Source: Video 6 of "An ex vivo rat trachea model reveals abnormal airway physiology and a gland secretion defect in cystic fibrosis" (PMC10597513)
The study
The authors slit tracheae from wild-type and CFTR-/- Sprague-Dawley rats (6 months or older) along the dorsal side, pin them open on a gelatin sponge in culture medium, and test whether these explants can be used to study airway and mucus physiology.

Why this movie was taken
It is part of the comparison of wild-type and CFTR-/- explants after 7 days in culture, washed 72 h before imaging. This is a CFTR-/- trachea 1 h after 10 µM carbachol, a cholinergic agonist and secretagogue; S5 Video is the wild-type counterpart. Single greyscale panel: label-free micro-optical coherence tomography (µOCT), a cross-sectional view in which brightness is reflectance; no dye or fluorescent marker. The method is used to measure airway surface liquid and periciliary liquid depth, transport of native particles in mucus, and ciliary beating. Acquisition is given as 40 frames per second; playback timing is not stated. No clock or scale bar in the frames.

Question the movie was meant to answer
After carbachol, what are the surface liquid layers, particle transport and ciliary beating like in a CFTR-/- trachea, compared with wild type?

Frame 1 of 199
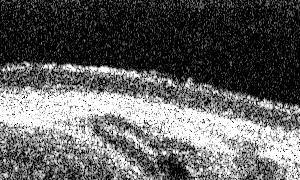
The tracheal lining is a ciliated, secretory epithelium on connective tissue. Normally its cilia beat in a thin periciliary liquid and propel the mucus above it. CFTR helps supply this liquid with chloride and bicarbonate, which draw water and help secreted mucins unfold. Carbachol acts on muscarinic receptors, raising calcium in gland and other responsive cells to drive mucus and fluid release, partly through calcium-activated chloride channels that do not need CFTR. The movie therefore asks whether a CFTR-/- airway, an hour into this stimulus, has enough liquid for cilia to beat and carry particles.

In this section the airway lumen is the nearly signal-free space, and the grey band under the surface is most likely the epithelium, resting on strongly scattering lamina propria; the oblique bands deeper down are probably connective tissue, vessels or gland structures. A thin, beaded reflective line caps the epithelium, with a few small peaks that could be ciliary tufts or adherent mucus. I cannot resolve a separate periciliary gap or thick mucus layer above it, which suggests a shallow surface liquid, although the grey band could itself include mucus. One frame cannot show whether the cilia are beating or anything is being transported.

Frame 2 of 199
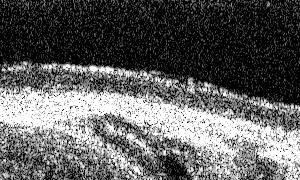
The epithelium and the connective tissue beneath it hold their place, so the explant is not contracting or drifting appreciably over this step. If each movie frame is one acquired frame, the interval is about 25 ms. Airway cilia in other preparations beat at roughly 5 to 20 Hz, so a beating cilium would cover only about an eighth to half of its cycle in that time.

The beads along the epithelial surface change in brightness and outline, and a faint reflective film has strengthened just off the surface on either side of the small peak, which itself stays put but looks broader. Moving ciliary tips could produce this. The lamina propria largely keeps its grain, so the whole tissue is not simply being redrawn; below it, only the banded structure changes comparably, perhaps because it holds fluid with drifting scatterers. One step cannot show a rhythm, and that is what would establish beating. The peak's fixed position fits a ciliary tuft or attached mucus, though one step is too short to exclude slow transport. The surface liquid shows no visible change in depth.

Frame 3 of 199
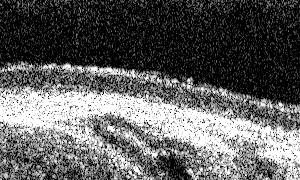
The airway surface keeps its overall layout over this step: the epithelium, the underlying lamina propria and the lumen hold their boundaries, with no visible swelling of the surface liquid or release of mucus. That is expected, since secretion and ion-driven water flow alter liquid depth over seconds to minutes, not tens of milliseconds.

The small peak on the downslope is still anchored in the same place and has narrowed again into a compact pair of reflective spots, while the faint films on either side of it have weakened. This could be cilia caught at different stroke positions, or a strand of attached mucus being tugged. The lamina propria keeps its grain from frame to frame, so the change belongs mainly to the surface, but three frames are too few to show a rhythm and beating remains unproven. Nor does the peak's staying put prove that transport has failed: mucus in healthy tracheae typically moves at millimetres per minute, only a few micrometres over these three frames if they are consecutive acquisitions.

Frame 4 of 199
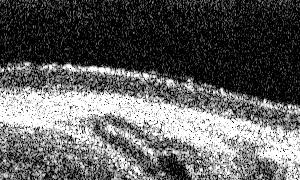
The CFTR-/- airway surface again keeps its boundaries, with no visible gain in liquid depth, no mucus emerging and no particle crossing the lumen. The peak on the downslope has lost its compact two-spot form and now looks like a fainter, slanted streak, still rooted at the same site. Its shape has now changed at every step without the base moving, which fits something attached, such as a ciliary tuft or tethered mucus strand, better than a free particle being carried along.

The oblique banded structure beneath the lamina propria has changed too, its dark and light layers looking more continuous, although the lamina propria around it has kept its grain. A shift of the explant would have disturbed both, so the banded structure probably changes from within, as a fluid-filled vessel or gland space with moving scatterers would; its identity is a guess. It therefore says little about what moves the peak. Ciliary beating is still neither shown nor excluded.

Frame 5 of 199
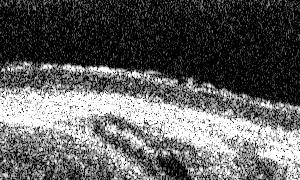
The airway surface now gives its first structured hint of ciliary movement. Two short reflective arcs stand slightly off the surface line, one upslope of the anchored peak and one just downslope of it, each with a darker sliver beneath. Both films were also strong at frame 2 and weaker at frames 3 and 4, so they return after three frames. In other µOCT work, ciliary tips on the effective stroke form arcs at about ciliary height above the cells, with the recovery stroke beneath (PMC3553101). A return after about 75 ms would mean roughly 13 Hz, an ordinary airway rate, but one recurrence is not yet a rhythm, and a thin mucus strand lifted by cilia could look the same.

The peak keeps its base and is upright again rather than slanted, which still favours a tuft or tethered mucus over a travelling particle. The lamina propria has held its boundary and grain, so bulk tissue movement does not easily explain the arcs. The slivers are too local here to count as a continuous periciliary layer, and surface liquid depth shows no overall change.

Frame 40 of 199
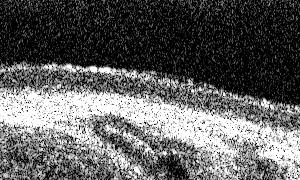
Cilia are beating on this CFTR-/- epithelium. Over the 0.9 s to this frame, if every acquired frame is shown, the surface reflections pulse rhythmically, and neighbouring patches keep different rates: on the crest, patches at about 8, 10 and 16 Hz lie close together, while the patch upslope of the anchored peak runs near 12 Hz and the one downslope near 16 Hz. One vibration of the explant would give every patch the same rate, and the lumen has no such rhythm, so the patchwork fits groups of ciliated cells with their own beats. It also shows that the two arcs at frame 5 were real, recurring structures.

Averaged over these frames, the arcs form a thin film held off the epithelium by a darker space, probably the space in which the cilia beat. The epithelium and lamina propria keep their thickness, and no mucus has emerged into the lumen.

The downslope peak is fainter but still at the same site. At a few millimetres per minute, typical of healthy tracheae, free mucus would have moved tens of micrometres, so the peak is a tuft or tethered mucus. It does not measure transport, as no free particle can be followed.

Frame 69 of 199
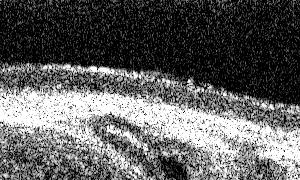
Cilia keep beating across this CFTR-/- epithelium, each patch at the rate it had in the previous second: about 8, 10 and 16 Hz in neighbouring patches on the crest, and near 12 Hz just upslope of the anchored peak. At that last site a thin reflective streak lies close along the surface, lifts into a faint film just above it and fades, within the last few frames. At 12 Hz one cycle fills only three to four frames, so no single frame shows the stroke clearly and the rhythm has to be read from many frames together.

Rates that differ between neighbours but hold from second to second suggest that groups of ciliated cells are set individually rather than entrained into one beat. The beat here is rapid, well within the usual airway range, so whatever CFTR loss has done to this surface, it has not stopped the cilia.

The peak has now stayed put for about 1.7 s, as a tuft or tethered mucus would. The surface liquid is no deeper and no free particle can be followed, so beating here does not show that mucus is being cleared.

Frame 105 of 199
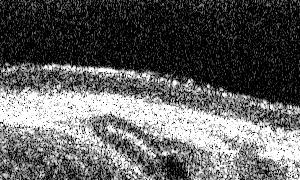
The cilia keep their beat over about 0.9 s, if all frames were kept, with the patch upslope of the anchored peak still near 12 Hz and the crest patches still at about 7.5, 9.5 and 15 to 16 Hz. A thin streak again stands just off the surface upslope of the peak, then fades within a few frames, one more pass of the same cycle. The deeper banded structure also flickers, but without a clear rate, so it does not weaken the reading.

Persistent beating makes biological sense: CFTR is not part of the dynein motor that bends cilia. Its loss is thought to impair clearance mainly through shallow liquid and sticky mucus, which load the cilia and hold mucus to the surface. In CFTR-knockout rats transport becomes severely delayed by 6 months, together with higher mucus viscosity (PMC9096080).

The peak has kept its base for about 2.6 s, consistent with a tuft or tethered mucus. A bright bead beside it appears only in the latest frame, so it is no evidence of transport. Surface liquid depth is unchanged.

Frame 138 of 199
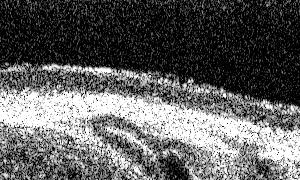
The ciliated surface of this CFTR-/- explant is in the same active state about 0.8 s later, if all frames were kept: the patches still beat at their own rates, the surface liquid has not deepened, no mucus has emerged, and the epithelium and lamina propria hold their thickness. The peak is still rooted at its site after about 3.4 s, consistent with a tuft or tethered mucus. The bead seen beside it at frame 105 is gone, without a visible path, so it was probably flicker rather than a carried particle.

The faint film just upslope of the peak still comes and goes at about 12 Hz. The banded structure below also changes, looking continuous, then beaded, then continuous again within about four frames, but a vibration of the explant or of the scan cannot drive both: the lamina propria between them stays steady, and the surface patches differ in rate. Where weak rhythms do reach the tissue below, they match the patch directly overhead, as expected if beating cilia modulate the light passing through them. Clearance remains unmeasured.

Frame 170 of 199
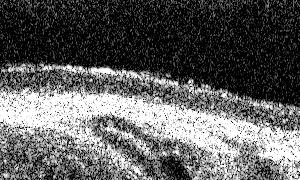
The CFTR-/- airway surface is still in a steady, beating state about 0.8 s later, if all frames were kept. The surface liquid is no deeper, no mucus has been released, and the anchored peak keeps its base. Over the roughly 4.2 s so far, mucus moving at a few millimetres per minute would have travelled a few hundred micrometres, so the peak is clearly attached, either a ciliary tuft or tethered mucus. That says nothing about how fast unattached mucus moves.

Just upslope of the peak, a smooth thin streak with faint specks above it has replaced a beaded surface, as at frames 69 and 105, while patches on the crest continue at about 7, 10 and 15 Hz. The cilia have kept these rates for more than four seconds without visible fatigue or stalling. The peak's own reflections pulse as well, close to 15 Hz, so it is either made of ciliary tips or is held among cilia that shake it. A small reflective spot at the base of the epithelium keeps its place while the surface moves, as expected if the motion belongs to the surface rather than to the explant.

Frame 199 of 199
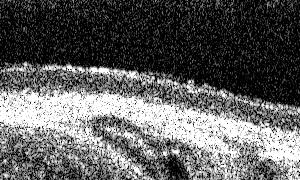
The CFTR-/- airway surface ends the movie still beating, about 0.7 s after frame 170 and roughly 5 s in all if no frames were dropped. The crest patches hold rates near 7, 10 and 15 to 16 Hz, and the patch upslope of the anchored peak stays near 12 Hz. Just upslope of the peak, the smooth streak has broken into a diffuse, beaded line, another phase of that fast cycle rather than a lasting change. The peak keeps its base, no mucus emerges, and no reflector can be followed moving along the surface.

The whole section has sunk very slightly since the start, epithelium and surface film together, so the surface liquid has not measurably thinned or deepened.

The best-supported reading is an actively ciliated surface under a thin film, with one fixed structure and no visible transport in this plane. In CF pigs, mucus strands attached at gland ducts hold back particles even during cholinergic stimulation (PMC9060506). The peak could be a small rat equivalent, though a ciliary tuft fits equally. Attributing any of this to CFTR loss needs comparison with wild-type explants.

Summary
Cilia on the tracheal epithelium beat in periciliary liquid and move the mucus above it. CFTR helps supply that liquid, and carbachol drives secretion through calcium. One hour into stimulation, the cilia of this CFTR-/- explant beat throughout about 5 s, if all frames were kept. Neighbouring patches hold different rates, mostly about 7 to 16 Hz, from start to finish, whereas the lamina propria keeps its pattern. One shared vibration could not do this.

A small peak stays rooted throughout, so it is attached, either a ciliary tuft or tethered mucus. The outer film just upslope of it appears to dim and fall in the kymograph, but the epithelium and lamina propria sink with it, by roughly a tenth of epithelial thickness or less, so no real thinning is shown. Below the lamina propria, one banded structure changes completely between frames without a clear rhythm, perhaps a vessel or gland space holding moving scatterers.

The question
The movie answers it partly. Ciliary beating is present, at ordinary airway rates. Averaging frames, which single frames do not do, reveals a thin film separated from the epithelium by a darker space in several patches, about a fifth to two fifths of epithelial thickness. That space is probably periciliary, but without a scale bar I cannot give a depth, and clear liquid would look as dark as the lumen. Transport was not detected: no reflector moves along the surface. In the wild-type counterpart, S5, a reflector above the epithelium does slide along for at least 2 s while the tissue stays laterally still. S5 also has surface rhythms of about 6 to 13 Hz, and a thicker hazy layer on one slope. This fits impaired clearance in the CFTR-/- airway, but it is one short movie of one plane from each genotype, and a movie without suitable particles would look the same.

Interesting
1. The cilia beat while no mucus is seen to move. Loss of CFTR could leave the motor intact and impair clearance through the liquid and mucus instead; in knockout rats, transport falls by 6 months as mucus viscosity rises (PMC9096080). I am confident of beating, less of failed transport. Added tracer particles, followed for minutes in both genotypes, would test it.

2. Neighbouring patches beat at different rates. This could be ordinary variation between groups of cells, poor coordination, or uneven mucus load. Confidence in the rates is high, in any cause low. En face recordings at faster acquisition, before and after washing, would show whether load sets the rate and whether waves cross patches.

3. The rooted peak could be mucus tethered to a gland or secretory cell, as strands are in CF pigs (PMC9060506), or a ciliary tuft. Its reflections pulse at about 13 and 15 to 16 Hz, which fits ciliary tips or mucus shaken by cilia. I am confident that it is attached, but not of its identity. Mucin labelling, cilia staining at the same site, and a reducing agent would distinguish them. Counting such peaks in both genotypes, before and after carbachol, would test a link to CFTR.

